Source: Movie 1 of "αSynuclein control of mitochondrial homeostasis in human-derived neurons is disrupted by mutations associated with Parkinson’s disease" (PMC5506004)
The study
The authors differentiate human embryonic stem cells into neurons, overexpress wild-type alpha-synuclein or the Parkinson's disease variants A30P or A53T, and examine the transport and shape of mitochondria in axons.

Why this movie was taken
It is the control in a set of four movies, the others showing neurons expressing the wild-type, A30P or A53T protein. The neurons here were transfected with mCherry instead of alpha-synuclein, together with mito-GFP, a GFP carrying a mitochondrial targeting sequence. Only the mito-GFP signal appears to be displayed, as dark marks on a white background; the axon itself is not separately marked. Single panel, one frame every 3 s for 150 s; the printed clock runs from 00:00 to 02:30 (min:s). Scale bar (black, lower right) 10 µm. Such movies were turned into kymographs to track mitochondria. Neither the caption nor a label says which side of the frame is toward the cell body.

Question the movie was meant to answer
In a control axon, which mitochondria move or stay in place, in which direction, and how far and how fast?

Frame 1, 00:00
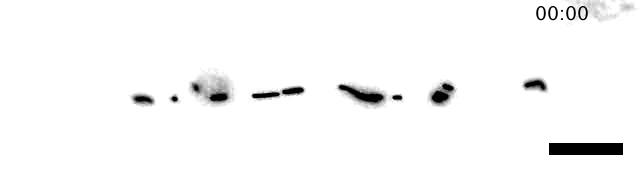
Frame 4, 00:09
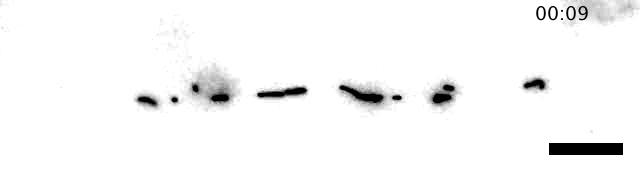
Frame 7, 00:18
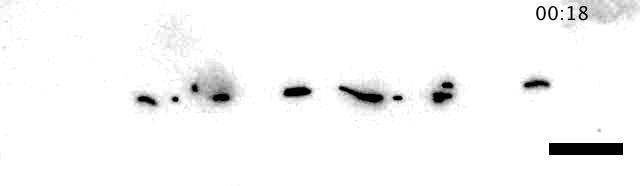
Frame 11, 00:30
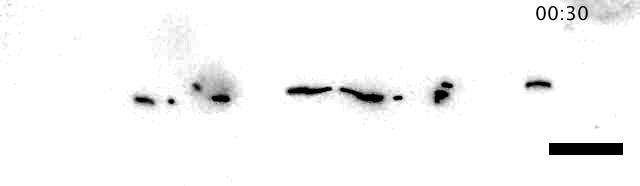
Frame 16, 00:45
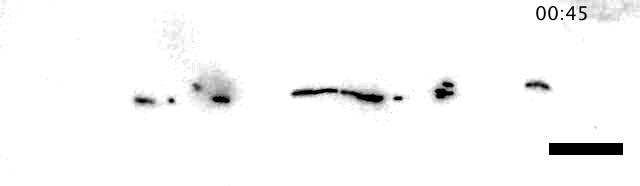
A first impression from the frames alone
One mitochondrion probably overtakes two others in sequence without lasting fusion. Seen: the pair collapses to about one rod length (00:18), then re-extends with the thin part leading. The thin rod later slides onto the long mitochondrion, separates from the stouter rod by 01:45, and a thin rod of about the expected length emerges past the dense far body by 02:30. The long organelle keeps both ends nearly fixed and regains its starting outline. Inference: the same organelle passed two others side by side, netting roughly 15 µm, so this axon has more than one usable track at these places and parked mitochondria are not absolute roadblocks. A kymograph could wrongly score this as fusion, fission or identity exchange. Identity is not proven while the outlines overlap.

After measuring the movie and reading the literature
One mitochondrion slides past two others
In one living human nerve fibre, a rod-shaped mitochondrion very probably slid past a short neighbour and then most of the way past a long parked one without lasting fusion, although it stalled for about 40 seconds where it met the long one.

The decisive tests, photolabelling and raw unsaturated data, are not available, so organelle identity is inferred. Within that limit the pixels support the first reader.

At the start a slender rod (A, 28 px, 3.8 µm) trails a stouter rod (B, 22 px), with a long parked mitochondrion (C, 47 px) ahead. Over 18 s A and B collapse to 27-28 px, A's own length, and brighten; they then draw out to 45-47 px with the thin part in front. Had B been knocked forward, the leader should be short and stout. At f21 the leader slips back 1.5 µm, the pair shortens with a bright overlap, and the next frame restores it. Two separate rods sliding over one another would look like this.

A's tip then rests at C's near end for about 40 s. From f29 a brighter patch advances over C, with a dimmer stretch beyond it that moves away until f37. Where both ends are independent of C (f35-37) the sliding rod is 25-28 px. After correcting for bleaching, overlap brightness is close to A alone plus C's tail alone, and the tail drops to its own level when the patch leaves. At f44-51 a thin rod is seen beside C's dense body and protrudes beyond it. A has moved 15-16 µm but still overlaps C at the end.

Some measurements are weaker or contrary. Early frames are saturated. An uncorrected sum test fell short, at 0.72-0.87. One reference mitochondrion seems to shrink as it bleaches, so lengths depend on threshold, and the patch outline merges with C's from f38. Lasting fusion is unlikely because a shared matrix label should even out within seconds (established knowledge); brief exchange remains possible. Tracks were not imaged, so 'more than one track' is untested.

Of eight encounters I counted in four movies, five passed: two here (one incomplete) and three of five in the A30P movie, where a fast mitochondrion keeps its 20 px length past two others. One WT encounter ended in contact; no overlapping A53T encounter was seen.

Fig. 2C plots this kymograph without comment on passing. Fly and zebrafish studies already describe mitochondria passing parked ones, overlap mistaken for fusion, and parked mitochondria as partial roadblocks. What remains new is one well-resolved example in a human axon, and a caution for kymograph scoring.

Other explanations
1. Bounce or identity swap at the first meeting: about 0.12. Predicts a stout leader of about 22 px; it is thin and 25-28 px. Saturation at f7-8 and threshold-sensitive lengths keep it alive.
2. Fusion with C followed by fission of a new prong: about 0.08. Predicts levelled brightness; instead a patch of about summed brightness moves along C and the tail then falls to single-layer level. Brief or partial exchange cannot be excluded.
3. Crossing or bundled neurites: about 0.05. Transfection is under 5% and all lie on one line, but the axon is not displayed.
4. Focus, bleaching or display artefact: under 0.03. Other organelles stay put while A slides, and the f21 slip reverses within one frame. Defocus may contribute to B's dimming.

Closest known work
Nearest: PMC4705540 (opened), Drosophila axons: moving mitochondria pass by stationary ones with or without fusion; overlaps 'when two mitochondria move past each other' are separated from fusion by size and visual cues; unresolved long overlaps are excluded. Same: passing without size change, and the scoring problem. Differs: fly larva; no single slow two-step pass in the passages read.
PMC6579510 (opened), zebrafish axons: stationary mitochondria act as roadblocks that slow passing mitochondria. Same: stall, then pass. Differs: centroid tracking in vivo, not outlines sliding.
PMC6823667 (opened), review: track switching and other ways past crowding.
PMC13131547 (opened), a model of mitochondrial collisions; theory only.
Left as new: only this resolved example in a cultured human axon, with its slip and stall.

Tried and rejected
Automatic finding of A's ends failed in f26-34 and is not independent of C from f38; only f35-37 are used. Unnormalised additivity in f31-34 came out at 0.72-0.87; bleach-normalised comparison with later frames came out near the sum, still approximate because of clipping. Half-maximum length of a reference at the right was unstable. The departure of a piece from a long WT mitochondrion, and the one from the A30P cluster (f46-49), were not counted because their entry is not seen. A53T splitting of a cluster at f16-18 is not passing.

